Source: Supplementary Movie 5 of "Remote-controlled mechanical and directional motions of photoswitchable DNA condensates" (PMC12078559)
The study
The authors build micrometre-sized condensates from branched DNA motifs and put azobenzene, which switches between trans (visible light) and cis (UV), into the sticky ends that join the motifs, then test how light affects them. There are no cells.

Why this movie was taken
It tests alternating illumination on condensates in which a light-responsive DNA (Yi) is joined by a six-branched cross-linker (L0) to a DNA without azobenzene (Y0). It is cited with a figure panel of Y3x5/L0/Y0 at 55°C, so that is probably the sample, though the frames do not say. Single greyscale fluorescence panel, sample between glass plates. Y0 carries Alexa405 (seen under 360–370 nm UV) and Cy3 (seen under 520–550 nm), so the imaging light is also the switching light, and brightness may differ between the two because the dye changes. Labels read "UV" at 0.0 s and "+Vis" by the last frame, 46.8 s. Recorded at 200 ms per frame. Scale bar 50 µm.

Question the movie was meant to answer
How, if at all, do the position and shape of the Y0 condensates change under UV, and after the switch to visible light?

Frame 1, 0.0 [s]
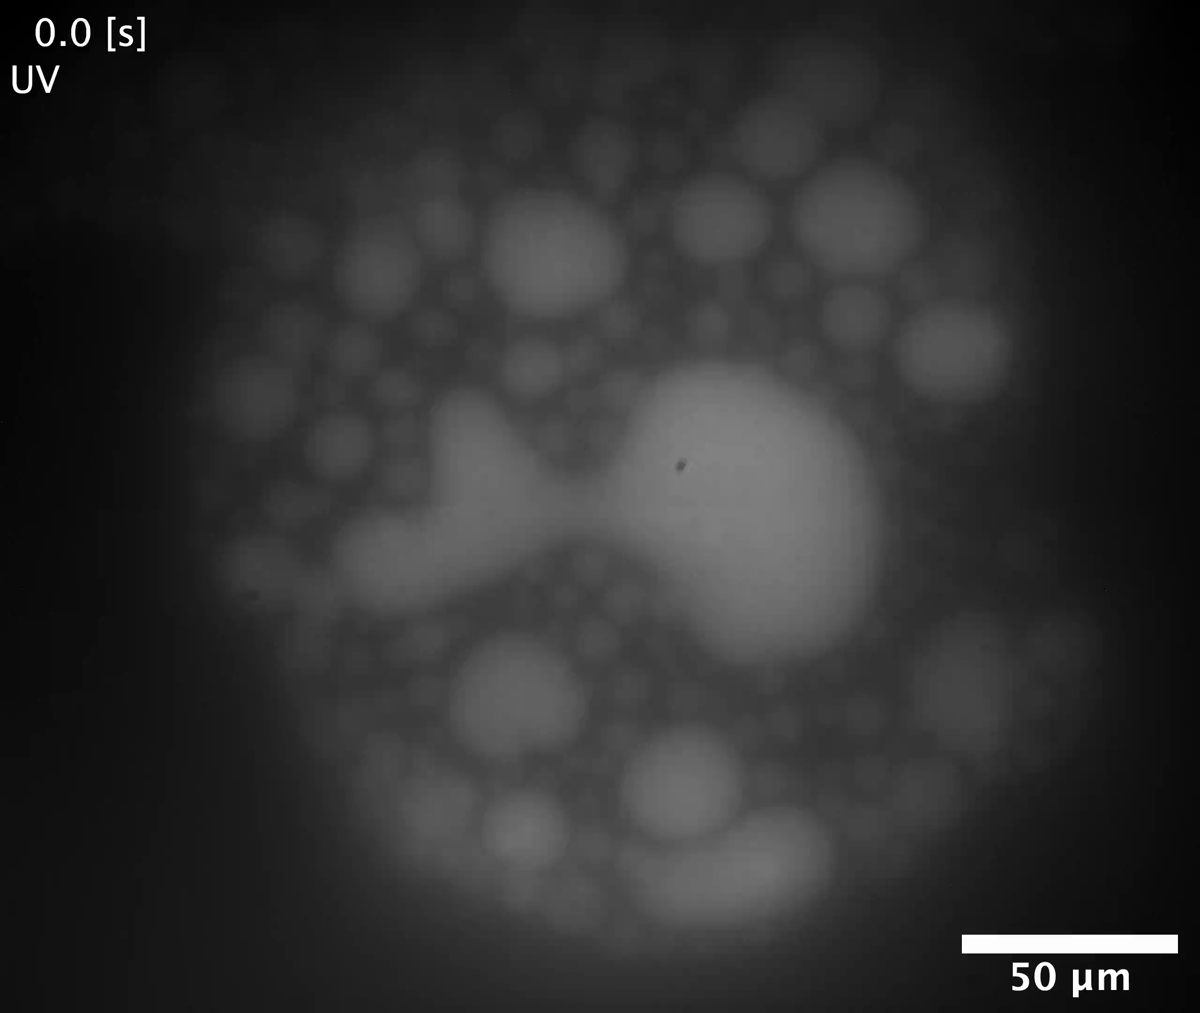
The droplets here are DNA liquids with no cells. Branched Y motifs bind one another through short sticky ends, and because these bonds keep breaking and re-forming near 55°C (the probable temperature), the network can flow while surface tension rounds it. Y0 carries the dye and no azobenzene. Its light-responsive partner, Yi (probably Y3x5), is unlabelled and so unseen, while the six-branched L0 can bridge the two and lower the tension between them. In most azobenzene-DNA designs, the trans form allows pairing, whereas UV-made cis disturbs it (PMC6271114, which also reports an exception). UV should therefore loosen the Yi network and leave Y0's own bonds largely intact; visible light should restore Yi. The test is whether Y0, itself insensitive to light, is moved or reshaped by its neighbour.

At the first UV frame, Y0 is condensed into many smooth, mostly round droplets, from a few micrometres to about 30 µm across, as expected of a liquid. The largest body, about 125 µm long, has not relaxed: a broad lobe is joined by a narrow neck to a forked lobe, perhaps through incomplete fusion or because surrounding Yi holds it in shape. The droplets fill a rounded area with a faint haze between them, which may be the Yi body they sit in or against, or only the illuminated spot; one frame cannot tell these apart, and it cannot show motion.

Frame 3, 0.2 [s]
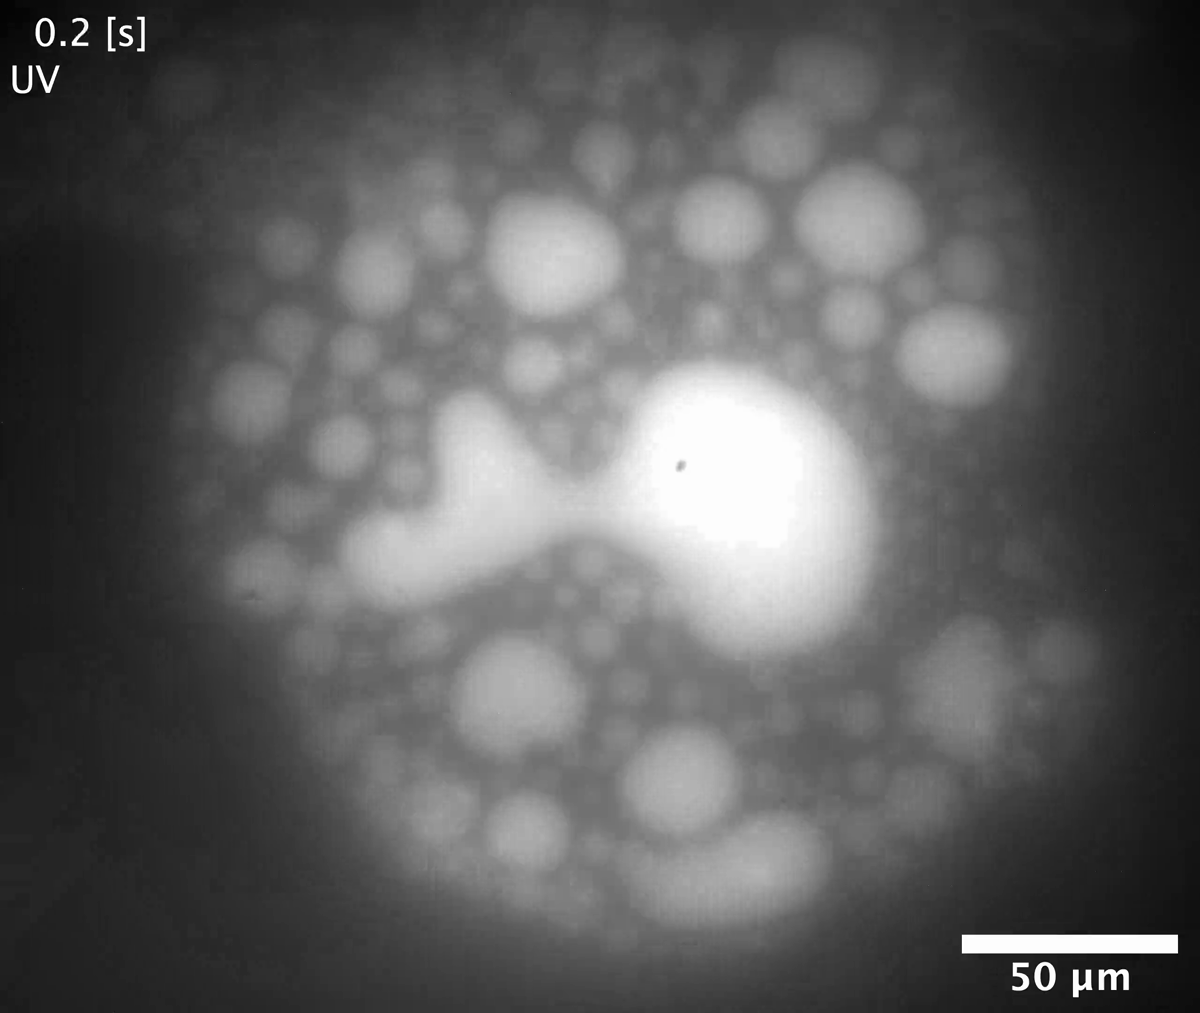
The Y0 droplets have barely had time to respond. The dye signal rises sharply in 0.2 s, but it does so in droplets and in the spaces between them alike. Y0 gathering from the surroundings would instead darken those spaces, and DNA motifs could not diffuse across tens of micrometres so quickly. The UV probably reached full strength only after the first exposure began, so that frame is close to the starting state. The faint small droplets now easier to see are therefore probably revealed, not newly formed.

The large body keeps its neck and forked lobe, and no droplets fuse or split. A few outlines look slightly less round or shifted by about a micrometre, but these shifts share no outward direction, even at the margin. Sharper contrast explains them better than a first pull from a loosening Yi network. Azobenzene may already be switching to cis, but the unlabelled Yi cannot show this, and the network has not yet responded in a way that moves Y0.

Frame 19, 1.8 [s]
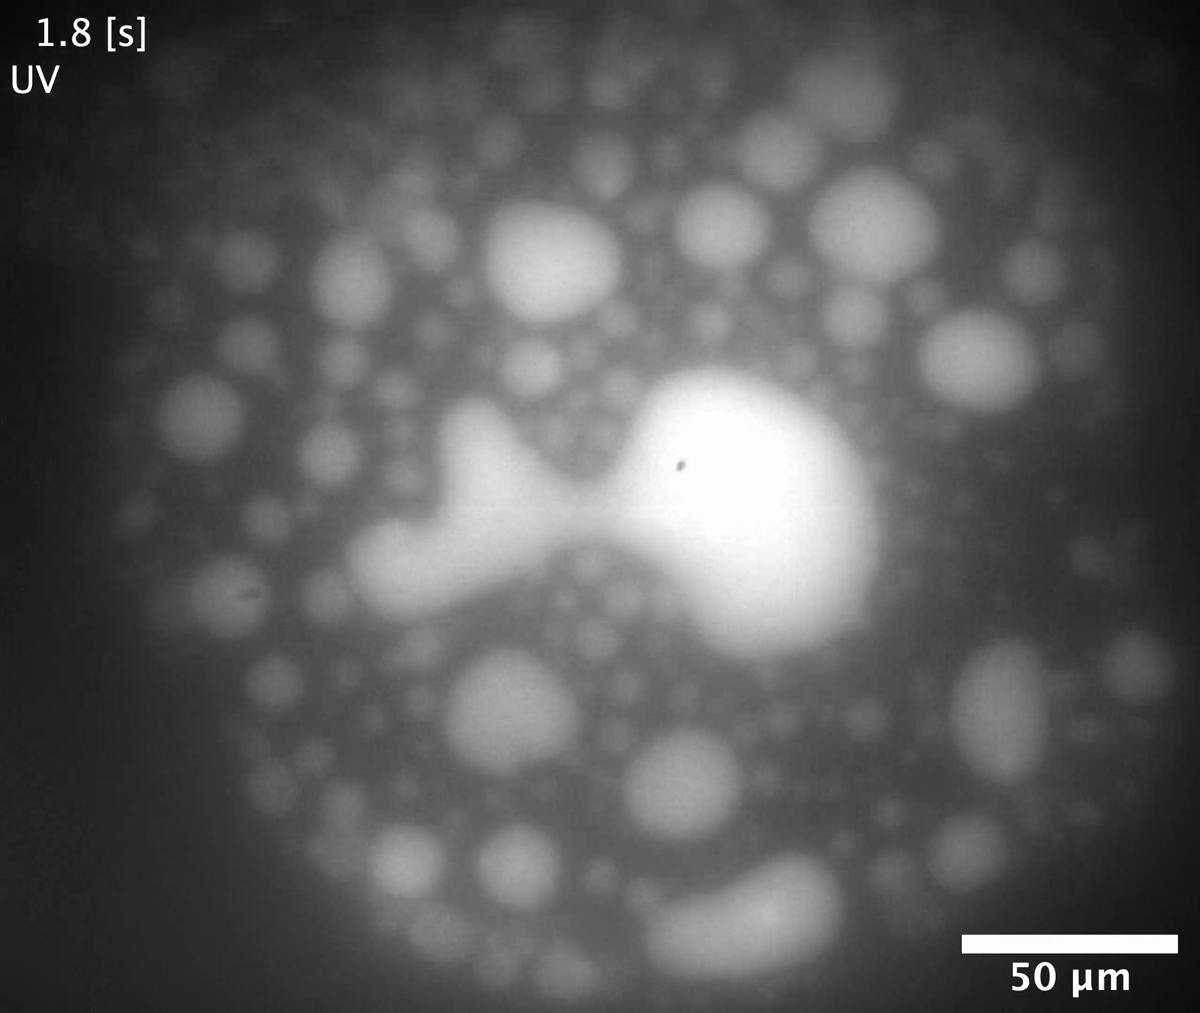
The Yi network is probably turning fluid under UV and spreading, carrying the Y0 droplets with it. Droplets near the left, right and lower margins begin to move outward within about 0.2 s of the last moment and cover 8–17 µm in 1.6 s, while the central body and small droplets beside it barely shift. They are fastest at once, at about 8–13 µm per second, and have already slowed to about 5–8 by the end, as expected if the body relaxes from a strained, rounded state when its bonds give way. Those opposite directions rule out stage drift, and Brownian motion would not be so coordinated. The spreading is uneven: upper droplets stay nearly still or sink slightly inward, perhaps because Yi is held or already wider there. Light-driven convection remains possible, since Yi is unseen.

Y0 itself stays condensed, as expected without azobenzene. Some outer droplets are oval across their direction of travel, the clearest on the right being about 1.4 times longer than wide, so viscous flow may be stretching them sideways. Outer droplets also sharpen, perhaps because a thick Yi body is flattening and bringing them into focus. The neck persists, with no clear fusion or splitting.

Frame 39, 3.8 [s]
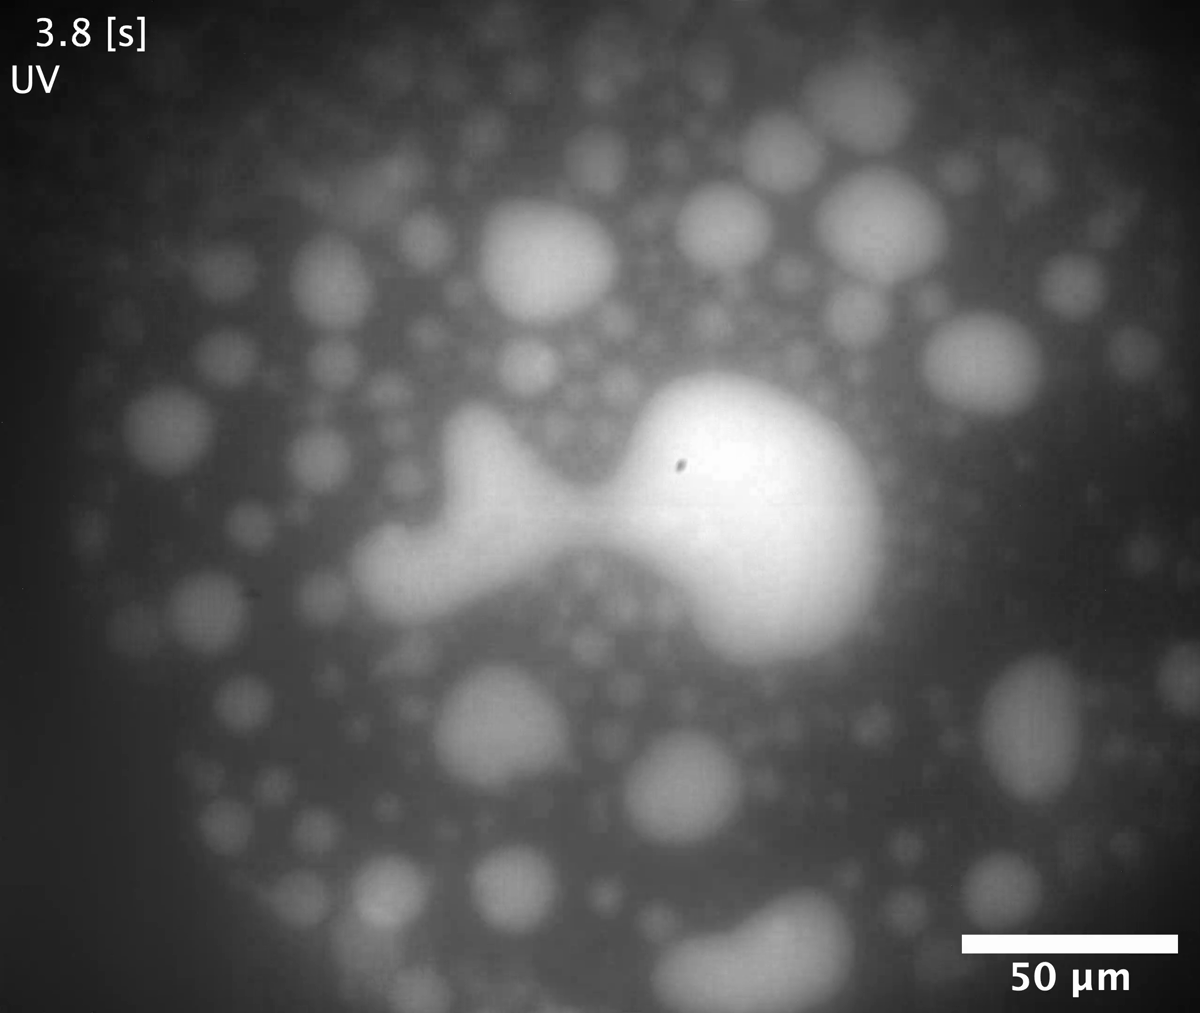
The UV-softened Yi body probably keeps spreading, still carrying the Y0 droplets outward, but it has clearly slowed: the droplet field now stretches sideways at a little under 3% per second, about half its first rate. Displacement grows with distance from the middle: the large body and its nearest neighbours shift by about 1–4 µm, while many droplets near the left, right and lower margins travel about 6–14 µm in 2 s. The gaps between droplets widen, as expected of inclusions in a stretching fluid. The flow remains lopsided: droplets on the upper right flank now move out sideways, whereas the topmost ones make little upward progress.

At the lower left, the edge of the faint haze advances with the droplets. That suggests it partly marks the Yi body holding a little Y0 or small unresolved droplets, rather than only the limit of illumination. Convection is still not excluded.

Y0 stays cohesive. The oval droplet on the right stays elongated across its path, the neck persists, and no clear fusion or splitting occurs. The general dimming is probably bleaching, perhaps with some thinning, not Y0 dissolving.

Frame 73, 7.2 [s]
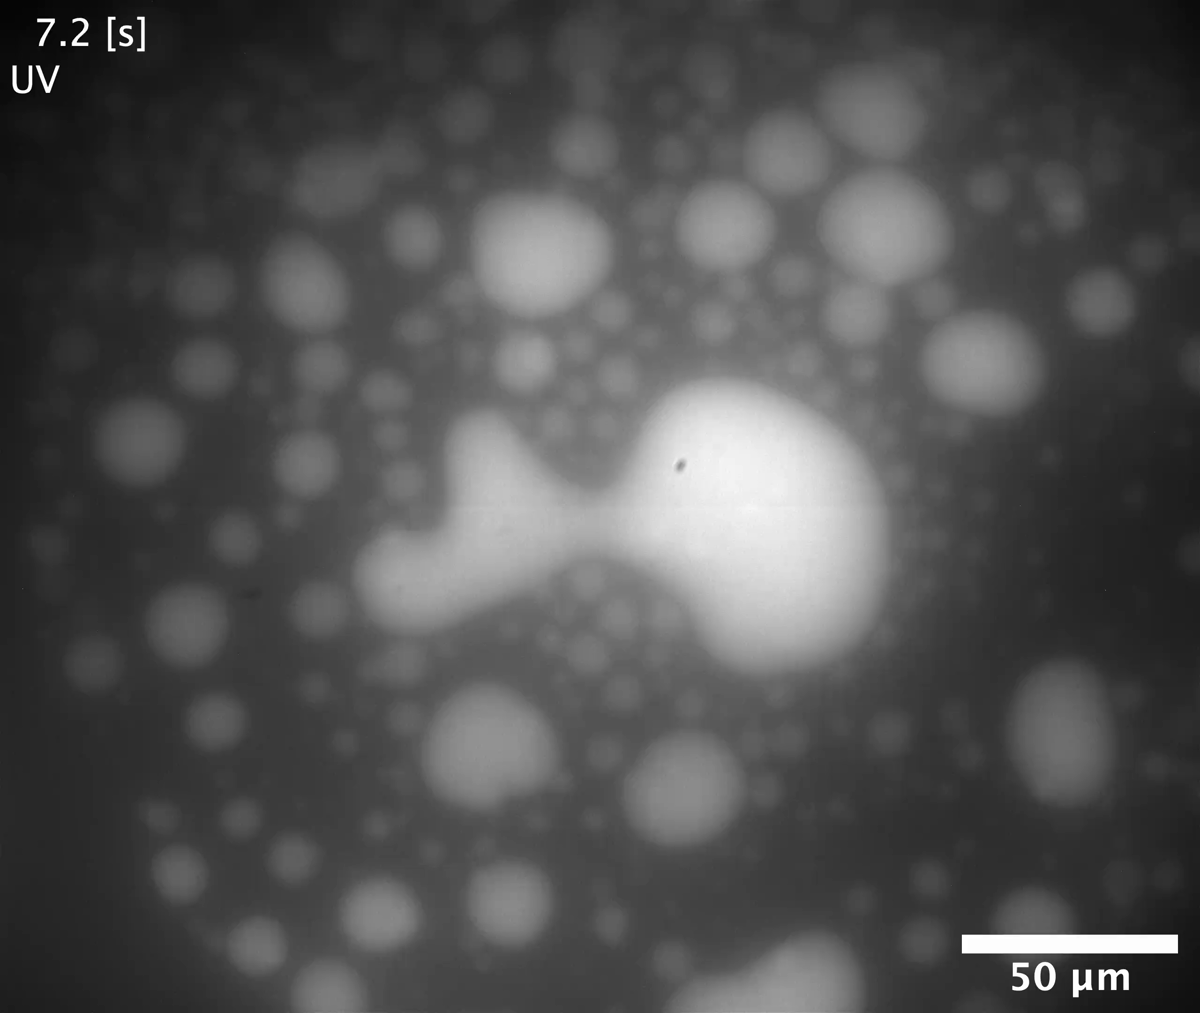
The UV-softened Yi body is probably still spreading, and it keeps slowing as it flattens: its sideways stretch halves again, to about 1.4% per second. Y0 droplets at the lower left travel about 15 µm in 3.4 s, and other flank droplets move about 6–11 µm, whereas the large body and its close neighbours barely shift. Slowing fits a viscous body whose drive to spread weakens as it thins. It makes steady light-driven convection somewhat less likely, though not excluded. The large upper right droplets remain almost stationary, while small ones beyond them travel about 7–11 µm outward and down the flank, so the spreading is still lopsided.

Y0 follows this flow while its own sticky ends hold it together. At the lower left, droplets that had overlapped in view are drawn apart, suggesting they lay at different depths and were never joined. The oval droplet on the right becomes slightly less elongated, probably because surface tension rounds it as the stretching eases. The large body's neck persists, perhaps a little thicker, so the flow is not pinching it apart.

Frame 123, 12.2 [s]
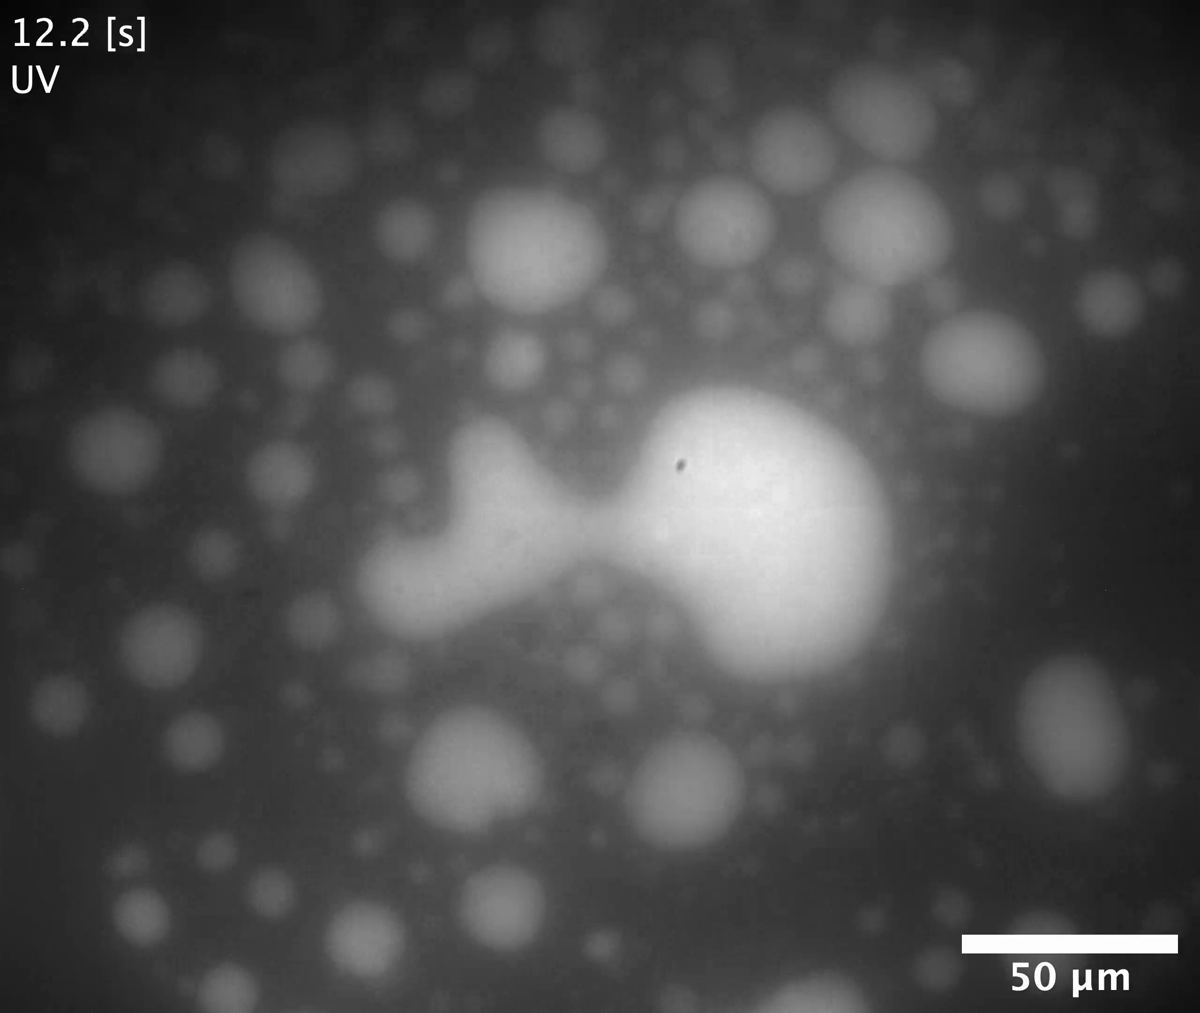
The UV-softened Yi body probably keeps spreading, but now mainly toward the left and lower left, and ever more slowly. Y0 droplets on the lower left flank travel about 12–13 µm in 5 s, their speed falling by roughly 40%, while those further in on that side move about 6–8 µm. The oval droplet on the right shifts only about 3 µm and the large upper right droplets hardly at all. Yi may have nearly finished spreading there, or may be held against the glass. The continued slowing under steady UV further favours viscous spreading over steady convection.

The large Y0 body stays nearly in place while neighbours beside its forked lobe drift away by several micrometres. It may touch the plates, or simply sit near the centre of the flow. Its neck persists. The oval droplet on the right holds its shape, about 1.35 times longer than wide, while the one at the upper left, where flow continues, becomes slightly more oval. Surface tension is therefore not yet strong enough to round either in this time. Y0's own bonds still hold, with no clear fusion or splitting.

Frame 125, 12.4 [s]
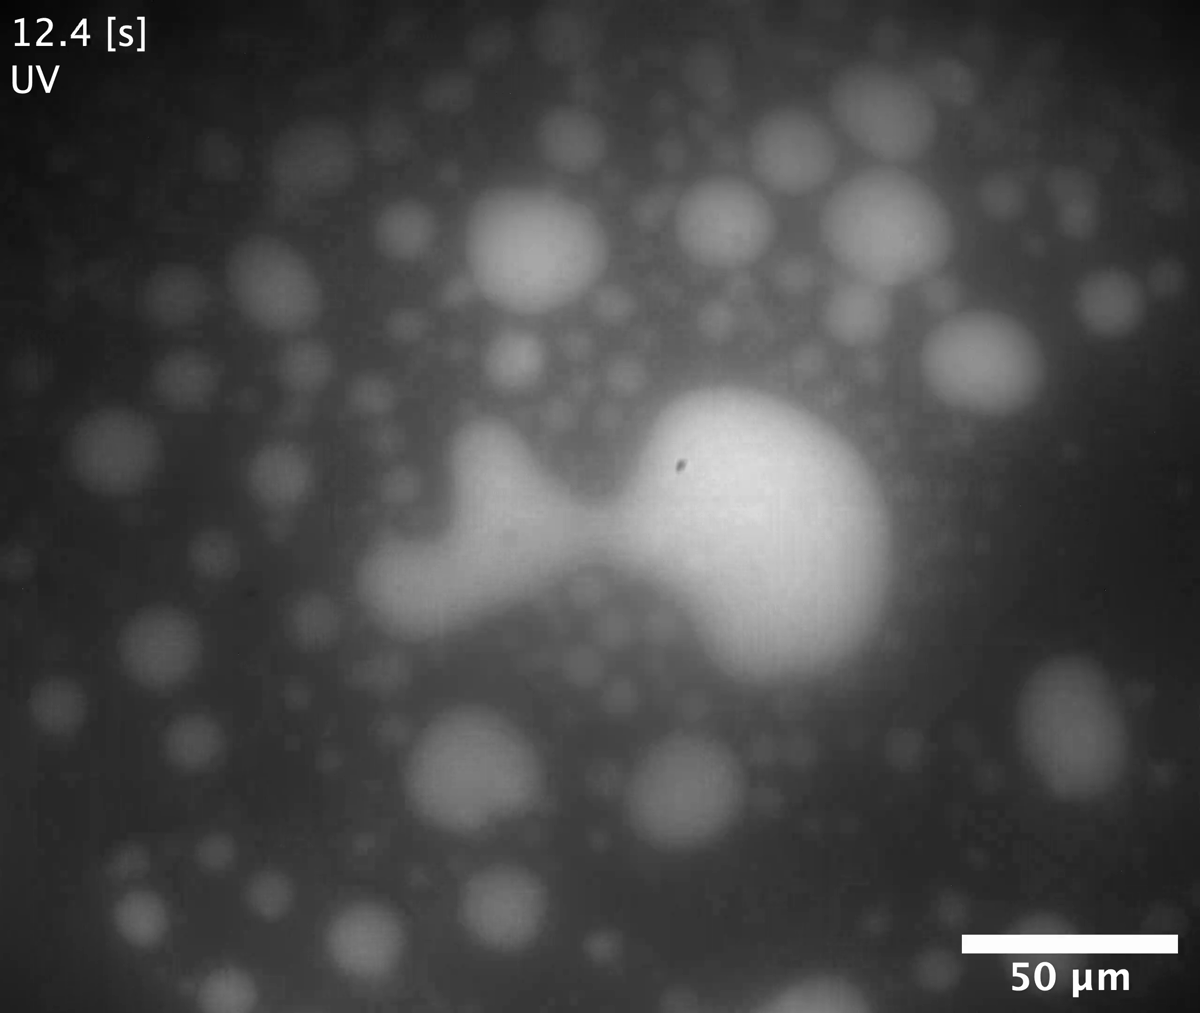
The Y0 droplets barely move in this 0.2 s. Some on the left and lower left shift outward by at most about half a micrometre, which is close to the limit of detection but in line with the slowing drift before it. The Yi network is therefore probably still fluid and creeping outward, with no sign of a stop or reversal.

Y0's signal drops slightly but abruptly, in droplets and in the spaces between them alike. Y0 dissolving would instead brighten those spaces, and bleaching was far more gradual, so the exposure or lamp output has probably changed. This could be the start of the switch to visible light, although the label still reads UV and the frame alone cannot confirm it. The forked body, its neck and the oval droplets keep their shapes, so any change in Yi's bonds has not yet had a visible mechanical effect on Y0.

